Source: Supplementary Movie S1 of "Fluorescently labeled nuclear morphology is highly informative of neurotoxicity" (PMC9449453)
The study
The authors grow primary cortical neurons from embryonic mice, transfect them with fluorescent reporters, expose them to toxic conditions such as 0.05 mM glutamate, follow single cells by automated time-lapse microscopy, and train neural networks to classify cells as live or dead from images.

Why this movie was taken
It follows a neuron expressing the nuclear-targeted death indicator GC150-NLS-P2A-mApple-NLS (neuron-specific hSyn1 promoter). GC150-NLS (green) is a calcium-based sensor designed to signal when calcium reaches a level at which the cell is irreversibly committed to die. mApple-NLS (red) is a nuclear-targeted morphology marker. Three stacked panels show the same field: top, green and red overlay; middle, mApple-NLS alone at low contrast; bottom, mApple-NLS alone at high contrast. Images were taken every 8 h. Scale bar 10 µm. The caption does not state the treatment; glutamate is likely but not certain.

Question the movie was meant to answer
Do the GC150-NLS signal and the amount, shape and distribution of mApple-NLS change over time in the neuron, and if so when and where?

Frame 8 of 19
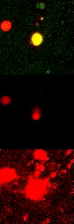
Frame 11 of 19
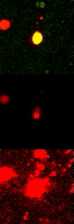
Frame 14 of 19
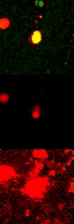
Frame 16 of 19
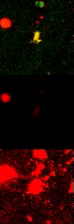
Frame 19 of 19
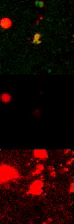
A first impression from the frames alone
The corpse loses GC150 one interval before it loses mApple. Frames: after about 96 h of strong somatic GC150, the signal drops and contracts between frames 14 and 15 while the bright mApple spot persists. The spot then collapses between frames 15 and 16, while the remaining GC150 strip hardly changes and the neighbour's nucleus does not dim. Knowledge: both proteins are split from one transcript, and a simple leak should release the smaller mApple at least as readily. Inference: something acts selectively on the sensor first (proteolysis, acidification or chelated calcium), and a later event (barrier rupture or detachment) removes mApple. If general, low GC150 late in an experiment could mark an old corpse rather than a recovered cell, which matters for single-time-point live/dead calls.

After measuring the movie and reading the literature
Dead neuron loses death-sensor glow before its red
In one dead mouse neuron, about four days after death, the green death-sensor glow fell to a fixed remnant in one 8-hour step while a dense red spot stayed bright, and the red spot then collapsed in the next step.

This is one cell in one movie, with no second movie, no raw intensities and no manipulation, so the cause is untested. What is seen is an order of loss. The neuron, dead by frame 2, stayed bright in the green death sensor and the red nuclear marker for 96 h. Between frames 14 and 15 green over the dense red spot fell from 177 to 74, after bleed-through subtraction, while red there stayed at its display ceiling (228 to 232). One interval later red in the spot fell to 21 and green did not change (82). Across the whole soma, green at least halved and then stayed flat, while most red went in the second step. The green left at frame 15 has the same pattern as at frame 16 (r = 0.94) and is probably debris. Neighbour sharpness and unrelated green debris rule out focus or dimming as the main cause.

Several measurements limit the claim. Outside the spot red falls too at the first step: strip red 115 to 74 alongside green 194 to 113, and both flanks lose both colours. Unclipped pixels far from the spot keep 36% of green and 53% of red; near it, 25% and 84%. The control interval, 13 to 14, already shows green at 71% with red at 99%, so green may have begun to decline earlier behind a clipped display. The size of the red loss depends on the illumination reference (8%, 17% or 28%).

These patterns fit two compartments best, by a small margin. The source paper shows the spot on condensed DNA and proposes that mApple is trapped by the shrunken nuclear envelope, and its Figure 1E shows a greener soma beside a redder spot. Failure of the soma followed by failure of the nucleus would give this order without selective attack on the sensor, contrary to the first reader's leak argument. Selective loss remains possible: if the strip seen at frame 16 is a constant remnant, the strip kept 40-74% of its removable red at frame 15 and about none of its removable green. Proteolysis, acid and calcium loss cannot be separated.

The practical warning is not shown: this corpse's displayed green/red ratio dipped to 0.95 but stayed above the live 0.34, then rose to about 4.

All source figures stop by 30 h or address other questions; none reports this event. The nearest test, by the same group with RGEDI and EGFP, found equal decay with n = 5,513. Left as new is one example of split order for a different sensor pair: a modest lead.

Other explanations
1. Sensor-specific loss (about 35%): proteolysis, acid or calcium loss darkens GC150 first. FOR: strip retention difference above and near-total loss of removable green. AGAINST: strip red and flank red also fall at step 1; the retention figure assumes an unchanging remnant; raw strip drops are similar (36% red, at least 42% green). Acid is less attractive as mApple is pH-sensitive; calcium loss is unlikely in a permeable corpse in calcium medium (established knowledge). The same group found equal sensor/marker decay for RGEDI/EGFP.

2. Engulfment, then acid quenching and digestion (about 8%). FOR: green-then-red order; remnant shifts about 6 px at frame 17. AGAINST: no phagocyte seen; astrocytes hardly acidify or degrade engulfed corpses over 3 days.

3. Display or focus artefact (about 10%): frame 14 is clipped and green may already have been declining (control 13 to 14 keeps 0.71), so the green 'step' could be the visible end of a slow fall. Focus and dimming alone do not explain it.

4. Autofluorescent or fixed remnant: likely for the strip from frame 15 on (pattern kept, G/R about 4). Explains residual green, not order.

5. One leak caught midway between channel exposures (about 2%): the spot does not fall in both colours.

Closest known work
Nearest: PMC8421388 (opened), the GEDI paper. It asked this question for RGEDI-P2a-EGFP: after glutamate death sensor and marker decayed equally (half-lives 20.45 and 20.73 h; p=0.93, n=5513) and the ratio was stable until debris disappeared. Same: P2A ratiometric sensor, glutamate death, late decay. Different: green sensor and red marker, nuclear-targeted, one cell, split order. Left as new: one example of split order for the GC150-NLS/mApple-NLS pair.
PMC9449453 (opened): nuclear trapping of mApple, which may explain the order.
PMC9556823 (opened in part): mApple is pH-sensitive.
PMC3312890 (opened in part): astrocytes engulf corpses but hardly degrade them.
PMC11864615 (abstract only): pH-based tandem reporters.
PMC9313431, PMC10199228 (abstracts only): protease activity in excitotoxic neurons.

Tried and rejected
My first reading, that the strip shows opposite-step loss in the same pixels, was too strong: with corpse registration both colours fall there at step 1, so sensor-specific loss was lowered to second place. Red correction depends on the reference chosen, so an 'about 8%' red loss is no longer stated alone.

Focus change, dimming, panel misregistration and bleed-through do not explain the spot result.

An old corpse looking live: displayed whole-soma G/R is 0.34 in live frame 1 (upper bound, red clipped), 1.52 at frame 14, 0.95 at frame 15, about 4 at frames 16-19. In this 1 cell it never returns to the live value. The spot alone at frame 15 does come close to live-like (green about 110 over red 255 in a check, against 132 over 255 at most in frame 1).

Neighbour-based alignment slips for the corpse when it moves; fixed-window strip values after frame 16 were discarded.

